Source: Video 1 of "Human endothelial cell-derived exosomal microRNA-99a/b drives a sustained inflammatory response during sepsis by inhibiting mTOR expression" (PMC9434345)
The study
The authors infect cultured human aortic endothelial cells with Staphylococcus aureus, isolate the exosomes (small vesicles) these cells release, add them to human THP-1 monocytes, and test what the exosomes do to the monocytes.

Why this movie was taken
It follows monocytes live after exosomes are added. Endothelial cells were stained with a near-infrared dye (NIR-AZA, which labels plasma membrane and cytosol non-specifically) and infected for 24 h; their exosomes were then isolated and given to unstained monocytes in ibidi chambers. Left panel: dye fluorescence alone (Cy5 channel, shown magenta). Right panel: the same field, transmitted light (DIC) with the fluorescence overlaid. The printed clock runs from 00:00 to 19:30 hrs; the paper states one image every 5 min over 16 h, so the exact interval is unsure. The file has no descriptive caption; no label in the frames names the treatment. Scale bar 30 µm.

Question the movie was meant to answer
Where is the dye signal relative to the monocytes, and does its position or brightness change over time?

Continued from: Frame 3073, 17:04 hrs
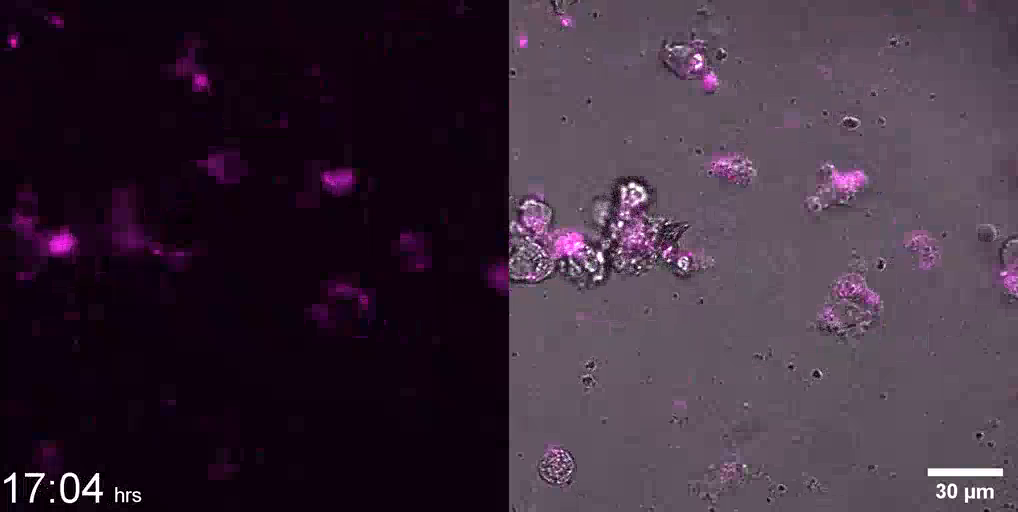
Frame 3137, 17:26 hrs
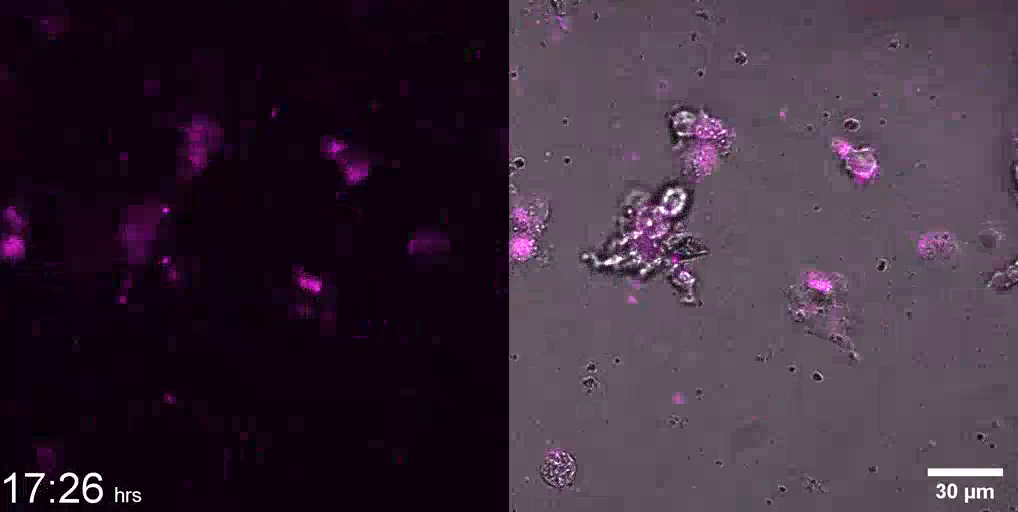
The clearest contact test so far ends without fusion or lasting engulfment. The labelled monocyte and its spiky neighbour separate into two bodies by 17:08, with the bright patch compact again, then touch and shift over each other until the labelled cell flattens against the spiky one at 17:26. The dimmer arc at 17:04 was therefore probably temporary flattening or overlap. The spiky cell stays weakly labelled, so no large transfer of NIR-AZA is visible, though a small one could be missed.

The strongly labelled cell and its partner that joined the mass from the left are separate from it by 17:12, another short-lived adhesion. The mass compacts, then extends arms by 17:26, probably through actomyosin contraction followed by new protrusion. Its labelled lower-edge cell sends out a thin curved process at 17:12 and retracts it, yet stays attached.

Above, the top monocyte briefly retreats, re-extends and by 17:18 contacts the free labelled cell again. They remain together to 17:26. The mid-field cell barely moves, and its dye becomes more diffuse without clear gain.

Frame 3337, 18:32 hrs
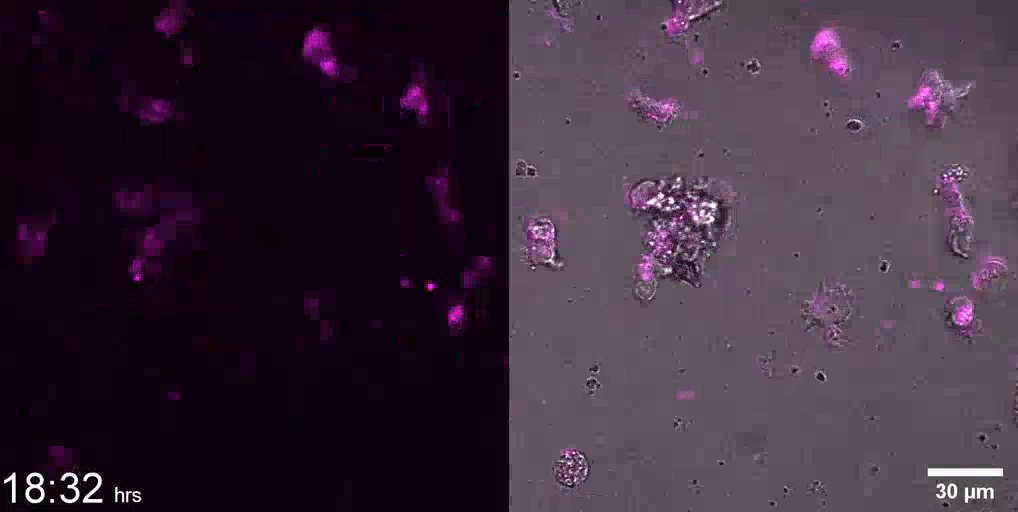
The labelled monocyte leaves its spiky neighbour after the longest contact yet, and this time the spiky cell appears to keep more NIR-AZA. The pair looks like one body with spread dye at 17:36, resolves into two bright bodies by 17:50, and parts by 17:55; the labelled cell then crawls about 25 µm away with a compact patch. The cell left in place, with radiating processes, carries roughly twice the summed dye the spiky cell had before 17:00. When it spreads at 18:32 it looks dim, but its sum is still about half again above that baseline. Its neighbour's sum is nearly unchanged, so transfer is possible but not shown; capture of labelled debris or a focus change could also contribute, and the cells overlapped closely enough that their identities are probable, not certain.

Cell shape does explain brightness elsewhere. The upper-right labelled monocyte is dim when spread at 17:36, shows a ring around a probable nucleus at 17:48, and is bright when rounded at 18:20, with its peak nearly doubled but its summed dye changing much less. Thickening and organelle gathering account for most of this. A bright speck touches it around 18:10, leaving some added dye possible.

The mid-field cell regains its crescent by 17:48, so its diffuse look at 17:26 was temporary. The mass persists while its upper neighbours separate by about 18:15. A bright two-lobed body, in place since about 17:44, lacks a clear cell outline; it could be an out-of-focus cell or labelled debris.

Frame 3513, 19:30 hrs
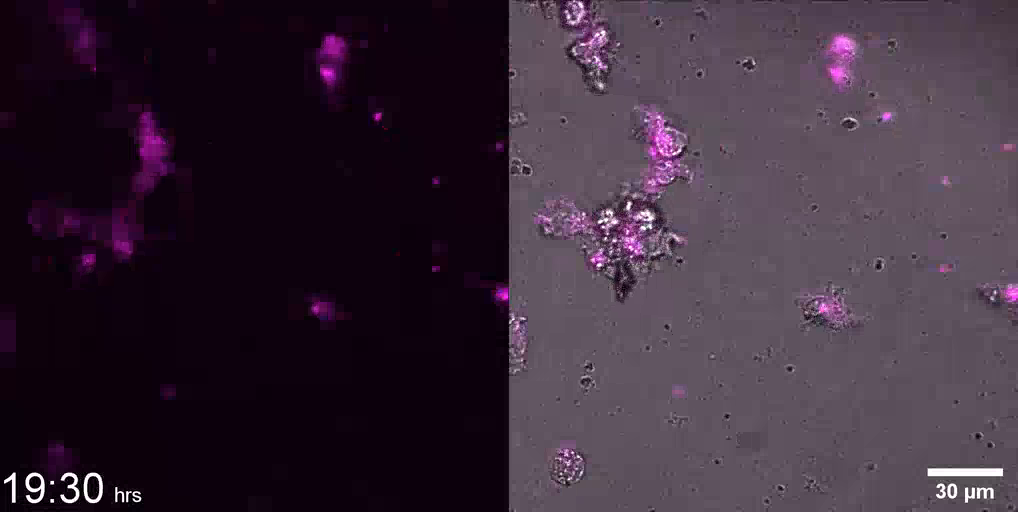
The spiky monocyte now holds a lasting patch of NIR-AZA. It is broad and dim through 18:42, gathers dye at both ends by 18:50, compacts by 19:02, and keeps a bright patch to 19:30 even after elongating. Its summed dye rises from about 20 to 34 arbitrary units across this interval, against about 13 before its contact with the labelled cell began, so contraction and gathering of existing organelles cannot be the whole story unless focus also changed. Delayed transfer, uptake of vesicles or capture of labelled material could add the rest. A bright speck lies about 25 µm away at 18:42, but its capture isn't visible, and the labelled neighbour leaves without renewed contact being seen. The cell can hold particles: an unlabelled one a few micrometres wide nears it from about 18:50 and lies against its edge from 19:01.

The mass recruits again: a monocyte on its left flattens, crawls across, touches it by 18:46 and is joined to it by 19:02. A labelled cell or process stretches about 30 µm from the top at 19:12, then shortens. By 19:20 it, or another cell, bridges to the free monocyte above, forming a labelled arm.

The two-lobed body keeps its place, shape and summed signal, so it is inert; faint rings around it suggest it lies out of focus, and a dead cell or debris both fit. The film ends with uneven labelling but far more dye in the field than at the start, so endosomal storage remains likely but unproven.

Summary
Human THP-1 monocytes meet dye-labelled exosomes from infected endothelial cells. In other cells such vesicles bind the surface and mostly enter by endocytosis; dynamin- and actin-dependent entry has been shown in cells bearing the scavenger receptor MARCO (PMC7733512). At 00:00 the monocytes are mostly round and single, with faint NIR-AZA mainly at their edges. They crawl from the first minutes, and by 02:42 they form clusters. Between 02:42 and 05:10 some cells gather dye into persistent one-sided patches while their total dye rises, as endosomes and lysosomes collecting beside the nucleus would. From 06:42 to 14:56 these become crescents around dim zones and change position even in stationary cells, while most visible monocytes come to carry some dye. A mass enters at 13:44 and from 15:20 cells join and leave it, probably through weak adhesions and actomyosin-driven crawling, and strongly and weakly labelled partners mostly stay distinct. Dye patches dim as cells spread and brighten as they round. One weakly labelled spiky cell carries about twice its earlier dye after a long contact (17:50) and ends with a lasting patch. Labelling remains uneven at 19:30.

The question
The movie answers both parts, with limits. NIR-AZA is associated with monocytes, alongside scattered labelled debris. It changes from faint edge signal (00:00) to off-centre patches and crescents (02:42–07:36), which then shift within cells (11:16–14:56). Brightness also changes: the summed signal in the field rises about ten-fold by 07:30, stays near that level until about 13:30, then rises again by roughly 1.6-fold, fluctuating to the end. The area occupied by cells does not grow to match, and free labelled specks do not brighten, so display drift is an unlikely cause. Followed cells gain too; the flatter monocyte roughly triples between 03:00 and 08:30. The late rise comes partly from labelled cells entering, and shape and focus limit exact measurement.

Patches within cell outlines suggest internal storage. Without optical sections, a membrane or organelle marker, or controls for free dye and autofluorescence, the movie cannot separate uptake from surface capping, or prove that intact exosomes entered. With lipophilic dyes, proteins and lipoproteins can carry label into cells without vesicles (PMC5699187); whether that applies to NIR-AZA is untested here. It also cannot show that exosomes caused the crawling or clustering.

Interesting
1. Neighbouring monocytes label very unequally despite contact (10:52–12:04, 12:56–13:04, 15:20). Uptake or retention may differ with cell state. The contrast is clear, its cause is not. Sort bright and dim cells, compare receptors, endocytosis and cell cycle, then re-expose both to exosomes.

2. Dye crescents move around a dim zone in stationary cells (05:10–06:42, 11:16–14:56). Organelles may be turning around the nucleus. I am fairly confident of the movement and moderately of this reading. Image nuclear, lysosomal and membrane markers in 3D, then inhibit dynein or depolymerise microtubules.

3. The spiky monocyte carries more dye once its labelled neighbour leaves (17:50–18:05), and more still by 19:30, while the neighbour loses no measurable amount. It could have acquired material by contact, from debris or by ongoing uptake. I am fairly confident of the gain, less of any one cause. Co-culture labelled with differently marked, unlabelled monocytes, with and without a separating membrane, and track total dye per cell in 3D.

